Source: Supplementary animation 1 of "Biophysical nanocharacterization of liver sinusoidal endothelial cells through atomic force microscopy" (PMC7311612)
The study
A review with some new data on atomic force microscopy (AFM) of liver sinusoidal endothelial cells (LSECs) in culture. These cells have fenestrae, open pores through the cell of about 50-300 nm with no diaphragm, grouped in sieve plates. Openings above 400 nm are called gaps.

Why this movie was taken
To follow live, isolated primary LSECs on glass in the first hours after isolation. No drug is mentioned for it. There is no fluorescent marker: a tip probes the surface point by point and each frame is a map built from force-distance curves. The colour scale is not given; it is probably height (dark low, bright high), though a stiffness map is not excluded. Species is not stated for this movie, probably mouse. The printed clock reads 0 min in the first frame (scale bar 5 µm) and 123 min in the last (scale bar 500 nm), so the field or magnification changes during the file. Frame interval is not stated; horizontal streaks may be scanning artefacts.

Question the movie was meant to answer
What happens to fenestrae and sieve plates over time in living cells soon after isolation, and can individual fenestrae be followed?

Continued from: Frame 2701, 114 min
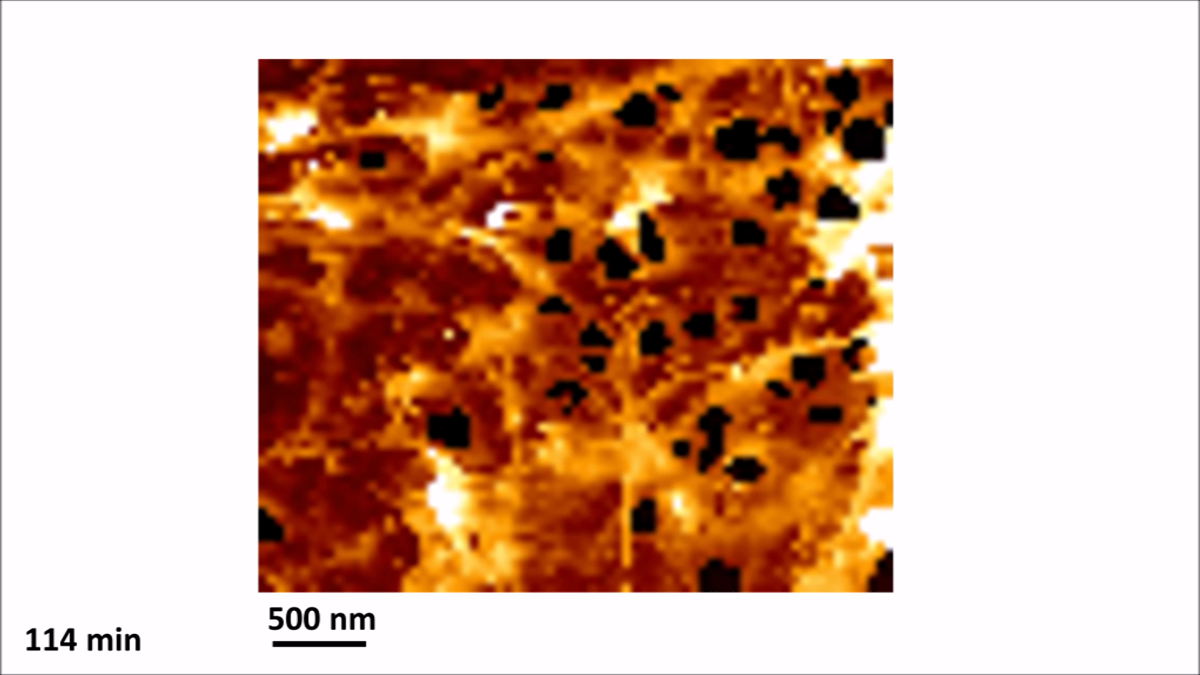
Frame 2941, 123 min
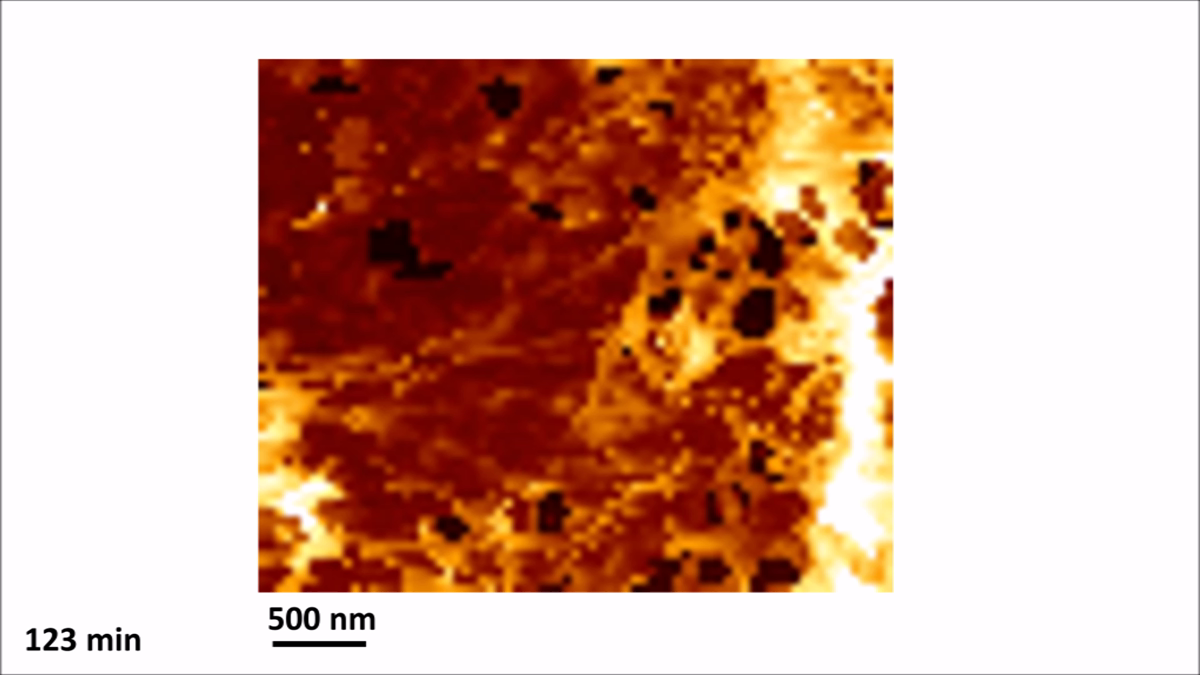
The fenestrated sheet goes through another round of plate building and ends with fewer open pores, roughly two dozen against nearly 40 at 114 min. A few fenestrae return to the low cytoplasm away from the margin by 116 min, and more by 121-122 min, so its pore-poor state was temporary. A smooth domain framed by raised strands at 119 min is about 1.2 µm across at 120 min, nearly empty and ringed by pores, but is broken up by 121 min. The paler pores at 119 min probably reflect map rescaling by a scan fault, not shallowing.

By 123 min much of the sheet is smooth and sparse, while small and large fenestrae, about 80-270 nm, pack a raised plate beside the broadened margin. Actomyosin contraction or cytoplasmic flow may have gathered them, with others closing. Intermediate floors in the margin's openings again fit overlap with a neighbour. One irregular opening, about 450 nm long, counts as a gap, perhaps fused pores.

Fenestration thus persists at two hours in shifting plates. Since the trough at 84-85 min the sheet has rarely carried more than 50 visible pores, fewer than the 55-80 typical of the first hour, so it has not fully regained its early porosity.

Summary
Liver sinusoidal endothelial cells spread into a thin sheet perforated by fenestrae, which in the liver filter plasma toward hepatocytes. At 0 min the sheet carries sieve plates and gaps of about 1 µm beside a raised cord, probably an overlapping cell margin. By 15 min the gaps have rearranged and an oval plate has narrowed; the view then moves to a smaller area.

From 21 to 123 min, fenestrae mostly 135-205 nm wide stay present while their plates form, disperse and regroup within minutes. Their typical size hardly changes, but their number does. About 50-80 are visible until 73 min. The count then falls from about 47 at 75 min to 27 at 78 min and a minimum of 14 at 85 min, recovers to 45 at 88 min and 51 at 103 min, and ends at about 26, without a lasting return to early levels. The margin alternately broadens, thins, bows and straightens throughout, and a strand beside it swings at 69-74 min. Actomyosin tension and a changing actin-spectrin mesh probably drive this, but neither was labelled or perturbed.

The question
The movie answers partly. At the population level, fenestration persists for two hours while sieve plates are rebuilt, with a deep trough at 77-87 min and fewer visible pores afterwards. The field and margin shift, so the later count doesn't prove lasting defenestration.

Individual fenestrae can be followed, but only some. In the first 75 min more pores recur in place from map to map than chance predicts: up to about 40%, for example at 51-52 and 60-65 min, against about 14%. The best single case is a crescent-shaped, partly floored pore beside the cord, recognisable at intervals from 58 to 78 min and staying within about 150 nm. That fits the roughly 20 min lifespan reported from live AFM (PMC8473804). Small groups at 102-103 and 112-113 min suggest dilation and constriction, the first better supported. Roughly 45 nm sampling, minute-scale intervals, drift and scan faults leave opening, closure, fusion and movement unseparated. Probing effects lack a control.

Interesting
1. Smooth, pore-poor domains appear and vanish within minutes (101-103, 109-111, 119-121 min), while pores often sit in slightly raised mesh. A changeable cytoskeletal scaffold may license pore formation, beyond thinness alone; an actin-spectrin ring scaffold has been proposed (PMC8473804). The pattern is fairly sure, the cause a guess. Live actin and spectrin labelling with AFM, plus mild actin disruption, would test it.

2. Pores drop from about 47 to 14 between 75 and 85 min, as ridges appear, then return within three minutes. This could be contraction closing them, or folds covering them. The drop is fairly sure, closure uncertain. Simultaneous calcium imaging, myosin or ROCK inhibition and faster scans could distinguish these; unscanned control cells would test for tip effects, including on the lower count later.

3. The margin's openings have intermediate floors (37, 48, 58, 123 min), suggesting that a fenestrated flap overlaps a second cell. This would change how pores are counted, and perhaps local filtration. I am moderately sure; differently labelled neighbouring cells, or electron microscopy of the same area, would test it.

